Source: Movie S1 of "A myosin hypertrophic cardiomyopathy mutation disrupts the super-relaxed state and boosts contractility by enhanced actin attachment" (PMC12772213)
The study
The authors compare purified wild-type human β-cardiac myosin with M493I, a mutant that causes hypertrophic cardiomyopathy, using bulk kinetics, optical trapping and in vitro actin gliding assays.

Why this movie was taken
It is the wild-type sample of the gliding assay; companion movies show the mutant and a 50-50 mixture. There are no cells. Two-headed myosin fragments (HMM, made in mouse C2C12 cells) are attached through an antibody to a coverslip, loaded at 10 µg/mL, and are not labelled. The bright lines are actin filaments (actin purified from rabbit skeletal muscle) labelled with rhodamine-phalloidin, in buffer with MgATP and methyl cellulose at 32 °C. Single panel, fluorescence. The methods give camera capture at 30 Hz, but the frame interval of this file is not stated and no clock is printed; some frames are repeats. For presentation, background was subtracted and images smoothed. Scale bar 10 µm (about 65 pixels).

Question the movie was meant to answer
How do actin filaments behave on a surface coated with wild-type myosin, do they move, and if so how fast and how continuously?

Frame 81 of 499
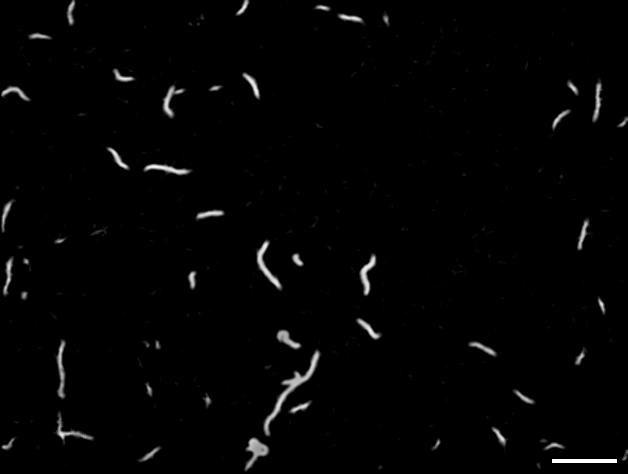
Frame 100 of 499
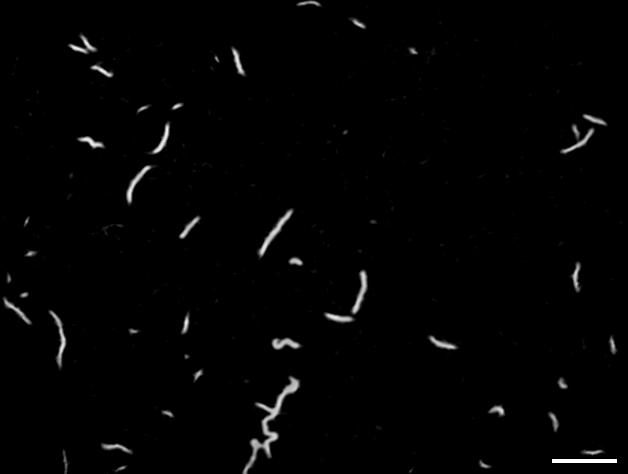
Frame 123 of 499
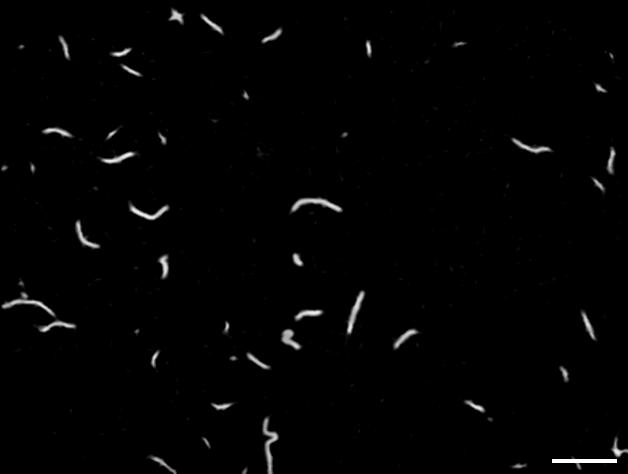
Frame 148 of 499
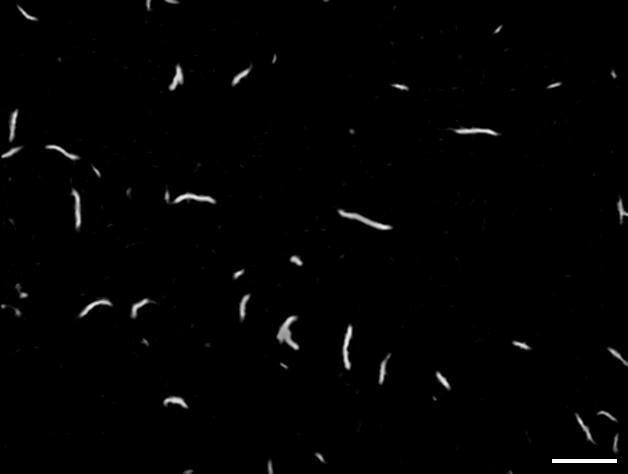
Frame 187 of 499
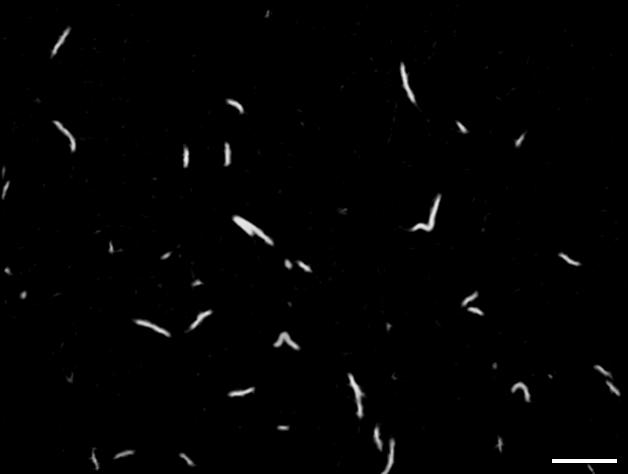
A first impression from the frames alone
Drag persists while the filament travels over two body lengths, so one fixed surface contact cannot explain it. Seen: this filament stays straight and moves at roughly 0.14-0.24 µm per frame while clear gliders make about 0.35. It covers about 15 µm before returning to full pace. Inference: a stationary inactive head would be passed once the rear slides over it, and a rigid attachment should stop or buckle the filament. A drag lasting more than two lengths must travel with the actin (damage, attached aggregate, a dim partner filament) or come from a broad patch of slow heads. The notes attributed it to a few non-cycling heads. Persistent filament-specific speed matters because it would broaden speed distributions without any difference between motors.

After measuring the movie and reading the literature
One actin filament slows in several steps
One actin filament glided at about half speed for three times its own length, in steps, and then sped up again. A few brief sticky contacts could explain this, but a load carried by the filament is not ruled out.

What came out against my reading comes first. Other filaments made 8 passages over the three points where fixed contacts would sit, and 7 were not slow. Two unconstrained windows describe the speed as well as three contacts do. The movie-wide count that I first relied on changes with threshold and leaves out cut-off episodes, so I withdraw it. The decisive tests, unsmoothed images and labelled motors, cannot be run here.

In this assay surface myosins push actin filaments along. A filament held back by one stuck head should be free once its rear has passed that head. The first reader saw drag that lasted longer and inferred a load carried on the actin or a broad slow patch.

The slow filament is real: 1 filament in 1 movie, with both tips agreeing. It ran near full pace at frames 76-80, fell to about 0.13 µm per frame at frames 86-118, held near 0.22, dipped to 0.17, and returned to 0.33-0.39 at frames 192-200. The most common speed is 0.33. The slow period covers about 3.3 body lengths, and over 100 frames it was the slowest of 23 tracks. If the mode equals the published 1.6 µm/s, it lasted roughly 20 s; this is inference.

One fixed contact therefore cannot explain the whole episode. The step to a load that travels with the actin, or a slow patch, does not follow, because several contacts in succession would also do. The slowing is stepped, and its deepest step covers less than one body length. A three-contact fit works best when the filament is given its measured length, though a second minimum lies at 9 µm. These contacts would have to be temporary, and they were not seen.

A carried load is not excluded. Against it, the filament is not brighter while slow and its speed was near full on both sides of the episode. For it, other filaments crossed the ground fast. A patch has mixed support: two neighbours slowed nearby, one of them bent, and there is a weak spatial correlation.

The parts of the paper seen give mean velocities and do not report such episodes. Temporary slow phases are already in print (PMC6445948), as are obstructing dead heads (PMC6494787) and pauses from long-bound heads (PMC5524339).

I judge this a known kind of event, most likely several brief contacts (about 55%), with the cause untested.

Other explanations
1. A load carried by the filament (damage, aggregate, dim or unlabelled partner), about 0.22. For: 7 of 8 passages of other filaments over the fitted points were not slow; a single second window of 2.8 lengths fits; release coincides loosely with a small fragment crossing at frames 178-192. Against: no added brightness; speed near full before and after; no lasting individual speed detected in 18 long tracks (halves, Spearman 0.03, p=0.91), though that test would miss a temporary load. Unlabelled cargo cannot be excluded, and the images were background-subtracted and smoothed.

2. A broad patch of slow or sparse motors, about 0.15. For: track 26 slowed to 0.12 nearby during the deep step, and track 631 was bent and slow (0.12-0.2) near there at frames 372-391; weak spatial correlation between filaments (r 0.09, null SD 0.04-0.05, pairs 6-20 px apart). Against: tracks 37, 300, 418 and 487 crossed at 0.28-0.37.

3. Chance fluctuation in motor number, about 0.06: autocorrelation falls to 0.24 by 48 frames; not formally tested.

4. Tracking, repeat or drift artefact, about 0.02.

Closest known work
PMC6445948 (opened by keyword), the nearest: gliding is heterogeneous because of random myosin distribution, with phases of temporarily decreased or zero velocity, which it segments. Same: slow phases in single filaments. Left as new: only the comparison of slow travel with body length in one filament, which did not settle the cause.

PMC6494787 (opened by keyword): dead heads act as obstacles; compares affinity purification and blocking actin and keeps only paths with CV below 0.2. Same: resisting heads. Differs: no single-episode analysis in the passages read.

PMC5524339 (opened by keyword): rare immobilised long-bound mutant heads make filaments pause, with two easily distinguished phases. Same: surface-bound heads interrupt gliding. Differs: full pauses, deliberate mixture.

PMC12100704 (abstract only): analyte bound to microtubules slows kinesin gliding, the carried-load idea in another system.

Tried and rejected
- Repeated frames or pace changes: none found.
- Extra intensity on the slow filament: none.
- Permanent slow ground: mixed; two neighbours slowed nearby, but 7 of 8 passages over the fitted points were not slow.
- Lasting filament-specific speed: not detected, n=18.
- The first spatial value (2.3 under 8 px) was dropped because stuck objects dominate it; redone in a check.
- The movie-wide 'episodes end within a body length' argument was withdrawn: it depends on threshold and leaves out cut-off episodes. The longest other episode (track 261, 2.9 lengths) is a tightly curling filament, whose centroid speed understates its motion.
- Not run: a test in unsmoothed data (not supplied); simultaneous passage of other filaments on exactly the same track (did not occur at the fitted points).

